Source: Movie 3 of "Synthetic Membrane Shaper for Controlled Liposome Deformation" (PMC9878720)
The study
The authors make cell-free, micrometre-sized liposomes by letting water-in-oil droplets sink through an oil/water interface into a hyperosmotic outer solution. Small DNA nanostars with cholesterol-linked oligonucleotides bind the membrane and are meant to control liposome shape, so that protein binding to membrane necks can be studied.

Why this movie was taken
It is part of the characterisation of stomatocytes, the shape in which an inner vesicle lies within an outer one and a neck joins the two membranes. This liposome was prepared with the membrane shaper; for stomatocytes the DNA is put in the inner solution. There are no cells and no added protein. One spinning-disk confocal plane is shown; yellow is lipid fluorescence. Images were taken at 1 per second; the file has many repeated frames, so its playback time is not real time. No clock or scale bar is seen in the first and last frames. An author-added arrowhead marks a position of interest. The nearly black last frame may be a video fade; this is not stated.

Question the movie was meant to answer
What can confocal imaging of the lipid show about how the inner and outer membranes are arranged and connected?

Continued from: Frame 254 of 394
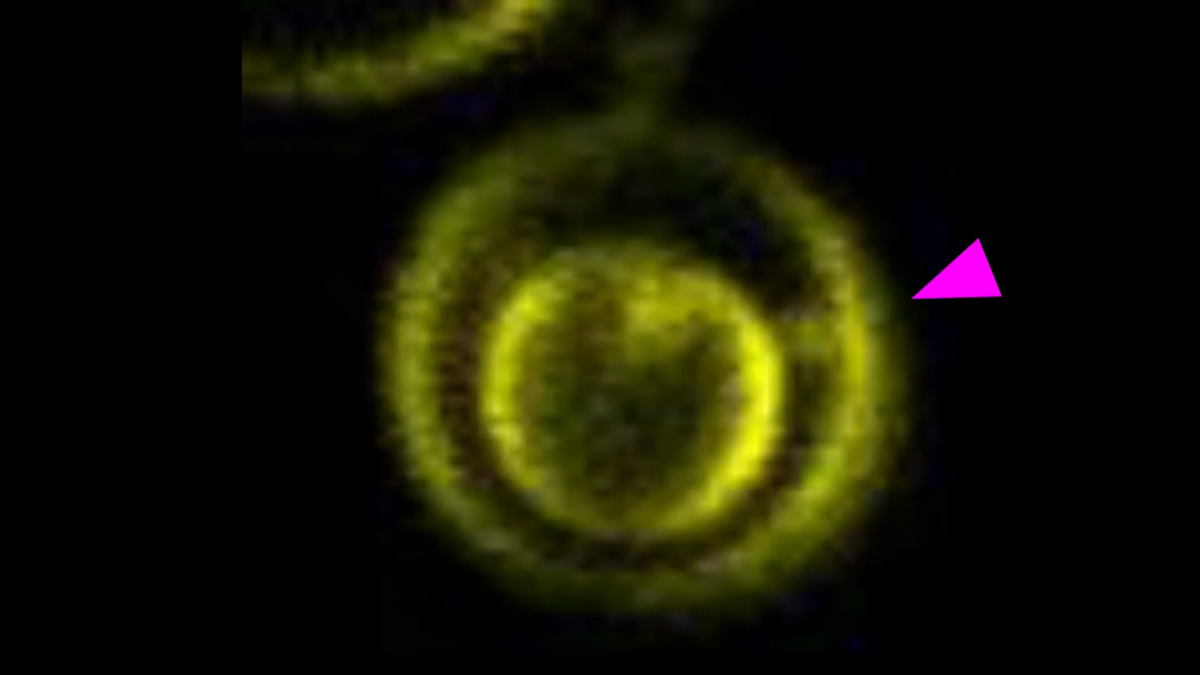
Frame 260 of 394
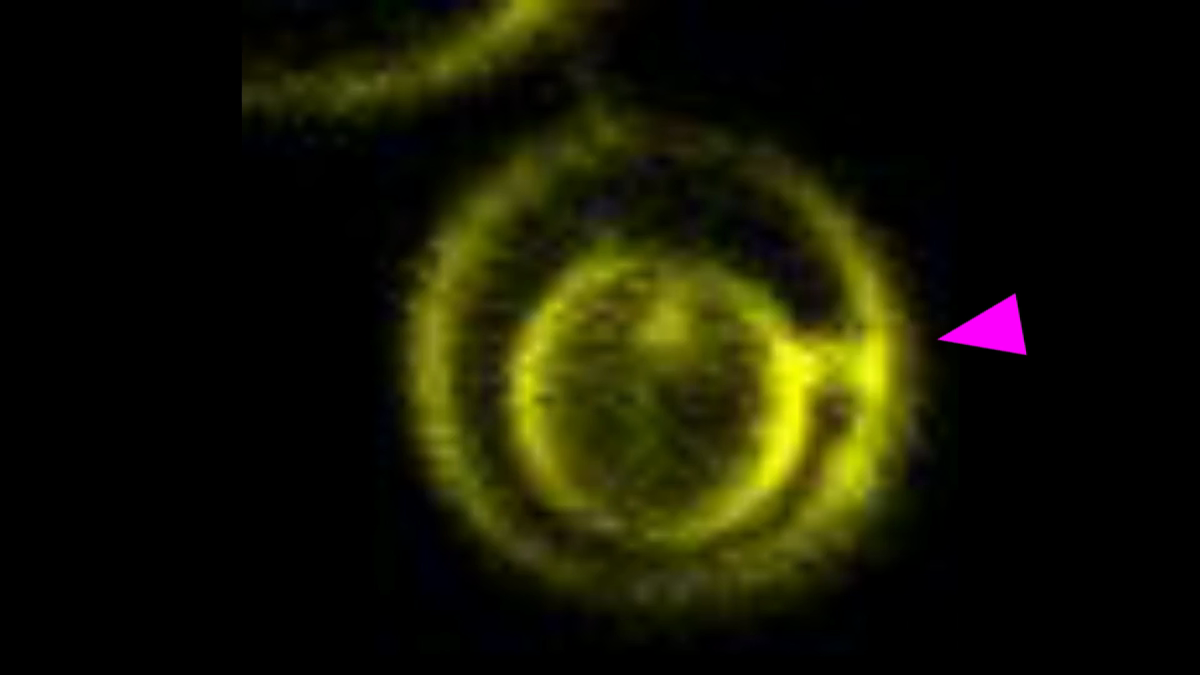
The neck swings back into the confocal plane and again joins the two membranes. It stays a faint haze for most of the interval, then returns abruptly as a short, bright bridge close to where the haze lay. The outer membrane sharpens at the same moment, so a shift or tilt of the liposome relative to the focal plane explains the return better than rapid refusion. This supports my reading that the haze was the neck leaving focus.

Both feet are now bright and flared, with a slightly dimmer waist, and the inner membrane draws to a point at its foot, as expected at a saddle-shaped junction. No pore is resolved. A thick lipid patch lies on the lumen side of the outer membrane, separated from the neck by dark lumen; it is probably a bud, aggregate or tilted membrane.

The internal lipid wedge fades, and a compact spot later appears nearby, favouring mobile lipid over a lasting membrane fold. Neither vesicle clearly changes size.

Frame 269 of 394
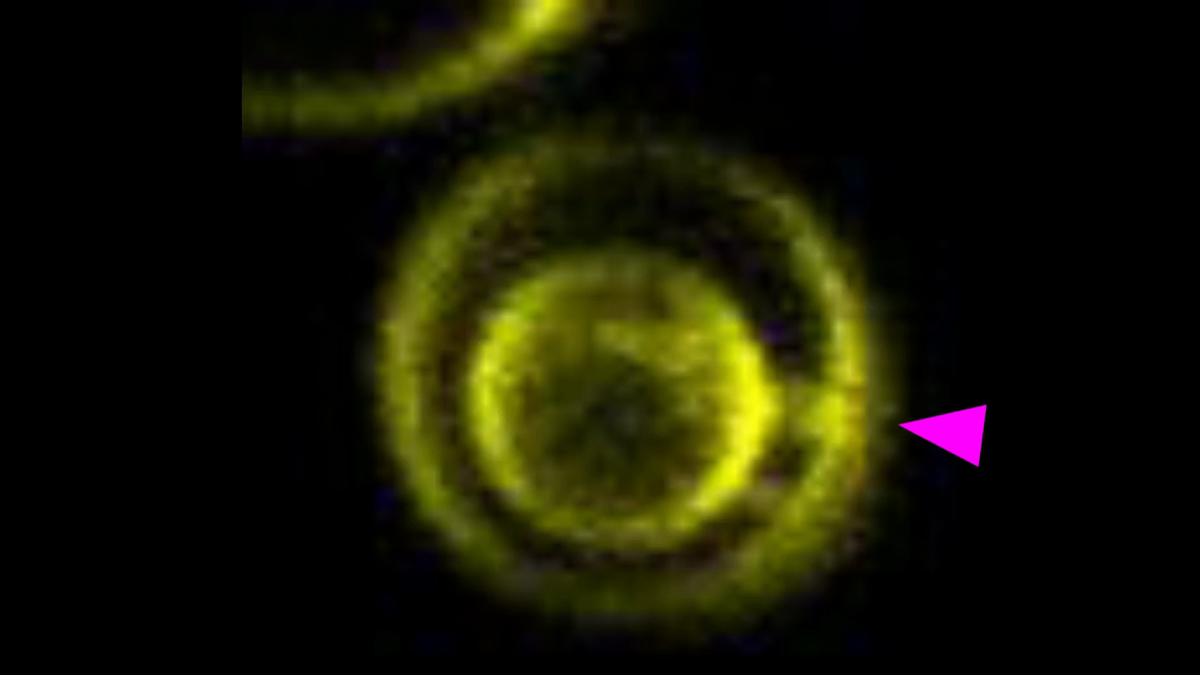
The neck keeps the inner compartment joined to the outer membrane while stepping abruptly along the rim. It first dims to a broad haze, then to a thin, weak bridge in nearly the same place, and only at the end shifts toward the flank where the outer-membrane patch lay. Its inner and outer feet shift together and the lumen it spans stays about as wide, so the junction seems to move as one unit. Rotation of the whole stomatocyte would do this, as would both feet sliding through fluid bilayer. The outer foot ends bright and the inner membrane is drawn into a blunt point opposite it, but the waist between them is faint, probably because it is tilted partly out of focus. No pore is resolved.

The outer-membrane patch fades and spreads, favouring tilted membrane or a mobile aggregate over a fixed bud. The internal lipid spot stretches into a strand reaching the inner membrane, then a wedge extending toward the neck side, so it may be a loosely attached internal membrane rather than free lipid. Neither vesicle clearly changes size.

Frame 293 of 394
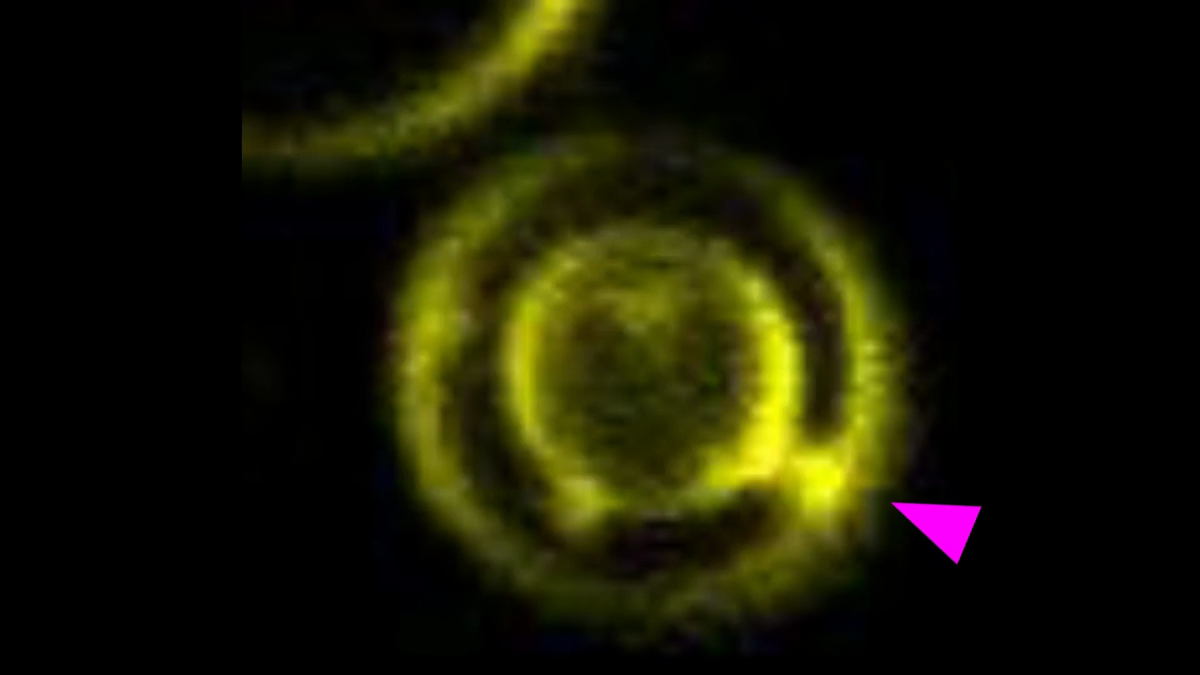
The neck drops out of the confocal plane and returns farther along the rim, still tethering the inner compartment. Its faint bridge fades until only dark lumen separates the membranes, then reappears as a weak link with the inner membrane drawn into a corner. It dims once more, then brightens steadily into the thick junction seen now. Both membranes are still in place during the gap, so tilt out of focus is likelier than scission and refusion. The two bright feet and slightly dimmer waist again suit a saddle-shaped junction, but no pore is resolved.

The internal lipid spot lengthens into a strand that ends at a new bud on the inner membrane, away from the neck. The strand then fades while the bud persists, pointing into the lumen. This weakens my reading of the internal lipid as free: it is probably a flexible tubule or string anchored at that site, which may also be the separate bright site seen earlier. Neither vesicle clearly changes size.

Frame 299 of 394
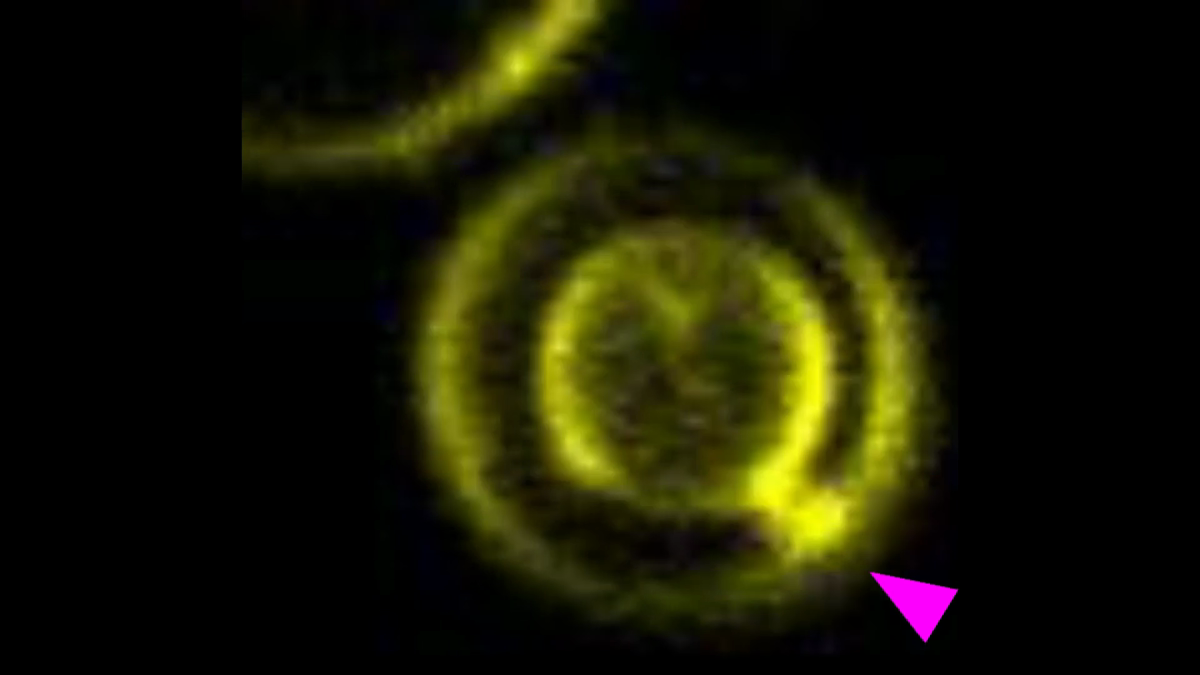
The neck stays in the confocal plane as a robust tether and moves farther along the rim, by roughly 15-20° in two seconds, while the whole liposome drifts and carries its inner compartment with it. The junction turns steadily, first brightening into an almost continuous bridge. Both feet travel together, ending as two bright lobes joined by a slightly narrower waist, as a saddle-shaped junction of continuous bilayer would appear. No pore is resolved, and neither vesicle clearly changes size.

The bud on the inner membrane flattens into a corner, shifted in the same direction as the neck, then merges into the rim. This fits partial rotation of the inner membrane, but the two sites do not move in step, so tilt or sliding through fluid bilayer probably contributes.

The internal lipid fades, then returns as a V-shaped strand whose arm reaches the inner membrane well away from the bud. My earlier suggestion that it is anchored at the bud is therefore less certain; its attachment may lie elsewhere or change.

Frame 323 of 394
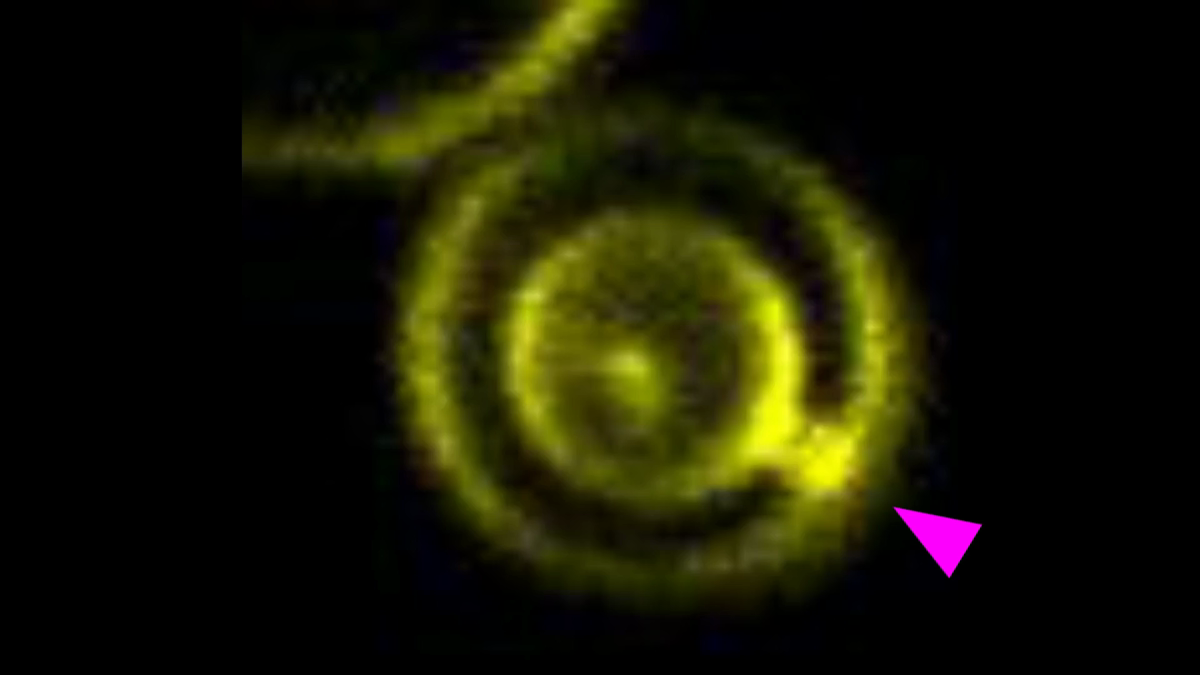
The neck remains in the confocal plane as a persistent tether, holding its place before stepping back along the rim, opposite to its recent travel. At first the junction varies between a bridge with a slimmer waist and a nearly solid block with little net turning; tilt and focus probably explain this better than repeated widening and narrowing. Both feet then shift back together by some 10-15°, and the junction ends as two bright lobes joined by a short waist. Such pause-and-step motion suits random turning or sliding through fluid bilayer, though weak flow could contribute. No pore is resolved.

The whole liposome moves toward its neighbour near the end, carrying the inner compartment, which sits slightly farther from the outer membrane on the neck's flank. The tether thus allows some play, and neither vesicle clearly changes size.

The internal lipid swings to one side and back across the compartment while the neck barely turns, then forms a central spot with a faint strand toward the inner membrane. It moves independently of the neck, probably as a flexible, loosely held tubule or aggregate.

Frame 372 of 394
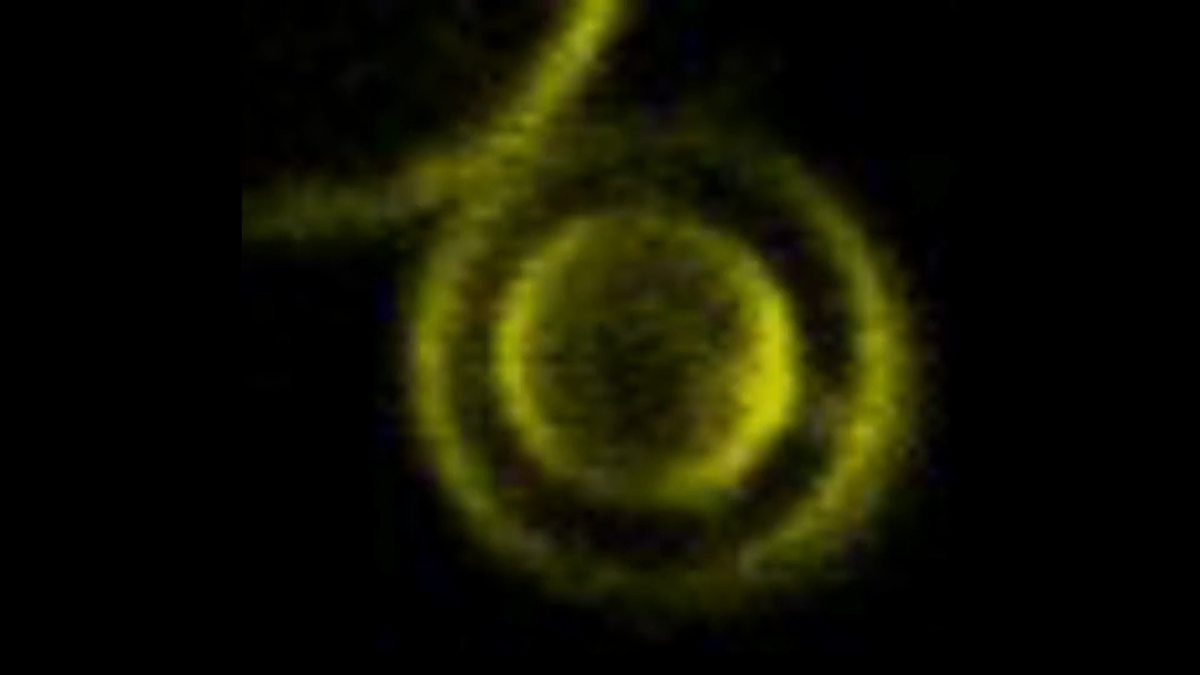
The neck leaves the confocal plane near the end, probably as the stomatocyte tilts or the neck slides again. It first holds as two bright lobes joined by a short waist, then drifts some 10-15° back along the rim and stays there. Its waist dims and recovers before the bridge is lost within about two seconds, leaving only haze by this frame. The lumen widens slightly on that flank, but both membranes keep their size. Because earlier losses were followed by return, focus loss remains likelier than scission, though this frame alone cannot exclude a break. A video fade has just begun, but the bridge is lost relative to the membranes as well.

The internal lipid elongates near the centre, swings toward the neck side, then forms a wedge converging on a bud that points into the lumen, well away from the neck. This repeat of the earlier strand-and-bud arrangement revives the idea of a tubule anchored there; both then fade. The neighbour's membrane now overlaps or touches the outer membrane, with no visible sign of fusion.

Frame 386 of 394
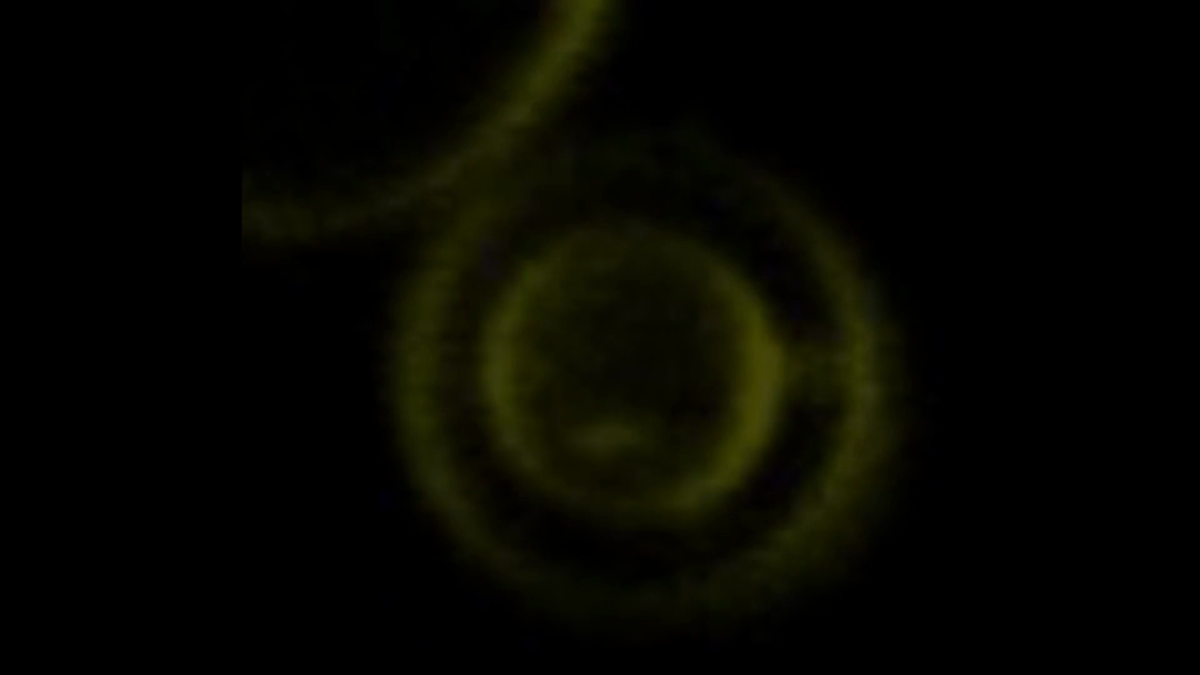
The neck probably tilts back toward the confocal plane, so the stomatocyte seems to have kept its tether through the latest loss. Only weak haze crosses the lumen at first; later a bright foot appears on the outer membrane, and by this frame a faint bridge meets a small point on the inner membrane. The link gains contrast while everything else dims, which argues against the scission I left open. It ends slightly farther back along the rim, continuing the reversal. No pore is resolved.

The liposome, its inner compartment and the neighbour all fade together while keeping their size. The dimming is a video fade, not bleaching or lipid loss, because it continues in equal steps even between copies of one recorded image. The neighbour's membrane keeps its smooth, unbroken contour at the contact, with no sign of fusion.

The internal lipid blurs beside the neck-side flank, condenses, then moves across the compartment as a short strand. It shows no visible attachment here, so anchoring at the bud remains unproven.

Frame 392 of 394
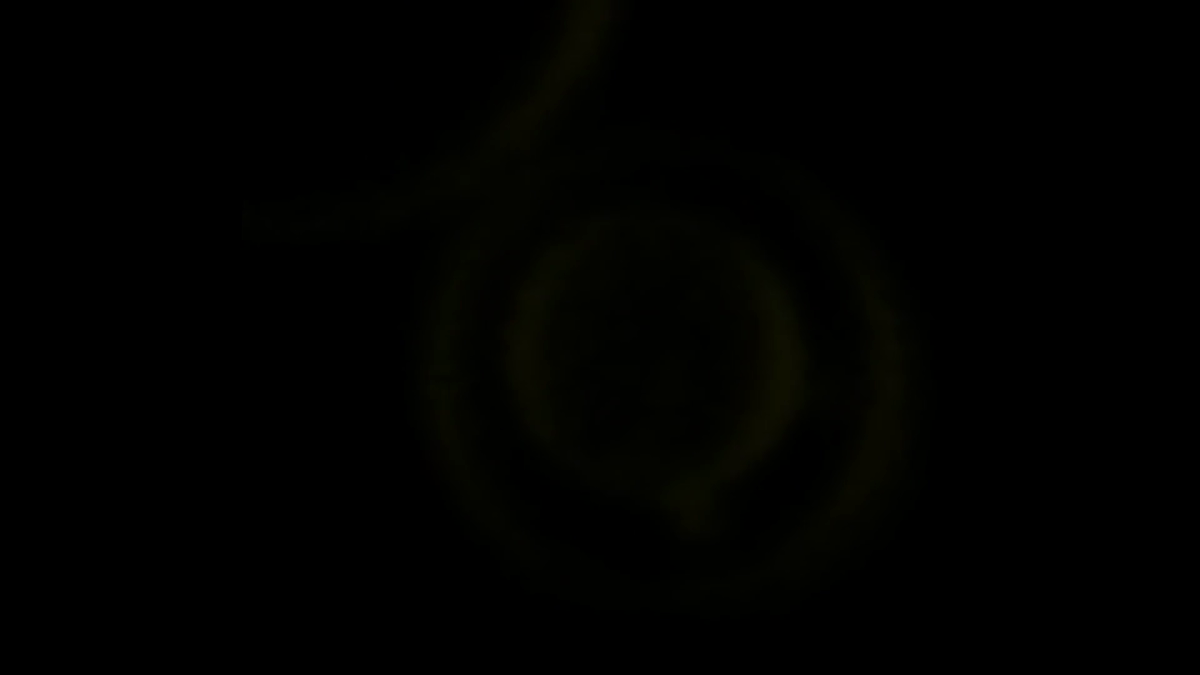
The stomatocyte keeps its nested shape to the end, but its neck is again mostly out of the confocal plane. Only a faint haze of lipid signal crosses the lumen on the flank where the bridge had just returned, without the bright feet of a focused neck. With the signal this weak, the haze cannot separate a tilted neck from out-of-focus membrane, so the final frames neither confirm nor break the tether. The whole liposome shifts slightly, and the inner compartment moves with it, as tethering would allow; both keep their size.

The bud on the inner membrane stands out again, pointing into the lumen well away from the neck, where the rim had been slightly thickened. Its recurrence favours a lasting structure at that site that tilts in and out of focus. The internal lipid is now a faint, more central spot with no strand to the bud, so anchoring there remains unproven.

Liposome and neighbour darken together, most likely a video fade, and their contact shows no fusion.

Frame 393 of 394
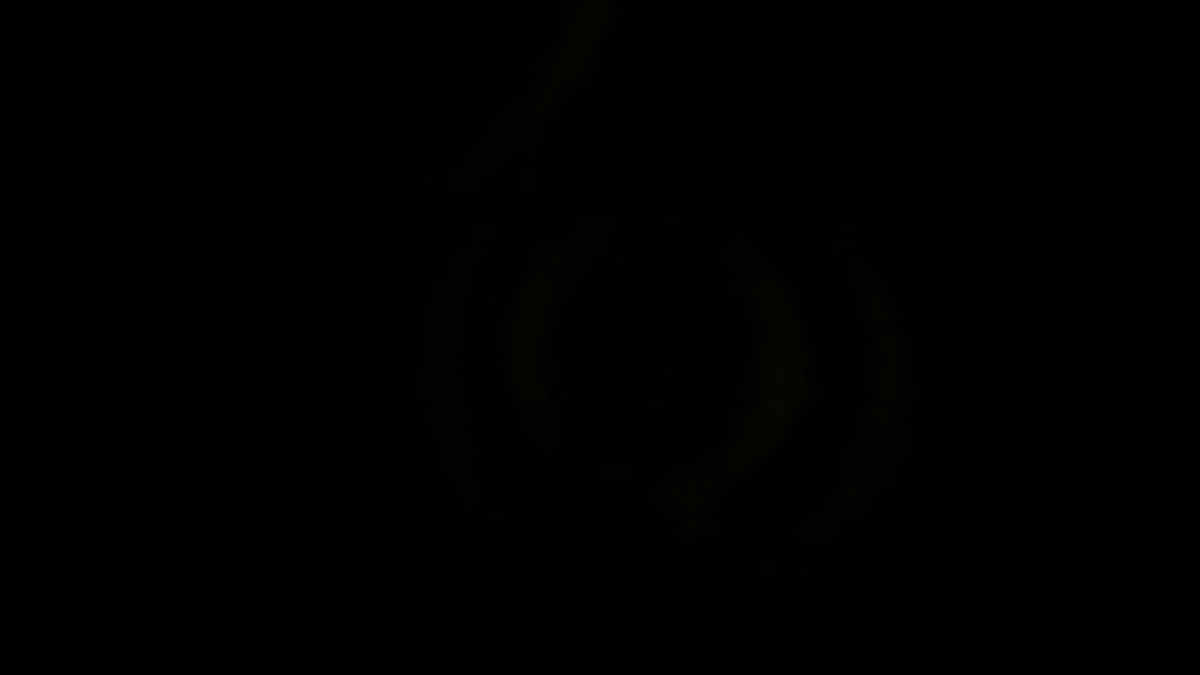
This step adds nothing about the stomatocyte: it shows the same recorded image as the step before, only darker, so no time passes. The inner compartment, the bud on its membrane and the neighbour keep their positions and sizes for that reason, and their stillness says nothing about stability. The outer membrane now seems interrupted at its weakest stretches, but these were already faint and have dropped below detection in the video fade. The bilayer need not have opened.

The haze across the lumen, in keeping with a neck tilted out of focus, is too weak to test the tether further. The case for a neck therefore rests on the earlier frames, where a bridge with flared feet repeatedly returned and moved along the rim. Those frames support a lasting membrane connection. Whether its pore is open, and whether the DNA nanostars hold it in shape, cannot be read from lipid fluorescence in one plane.

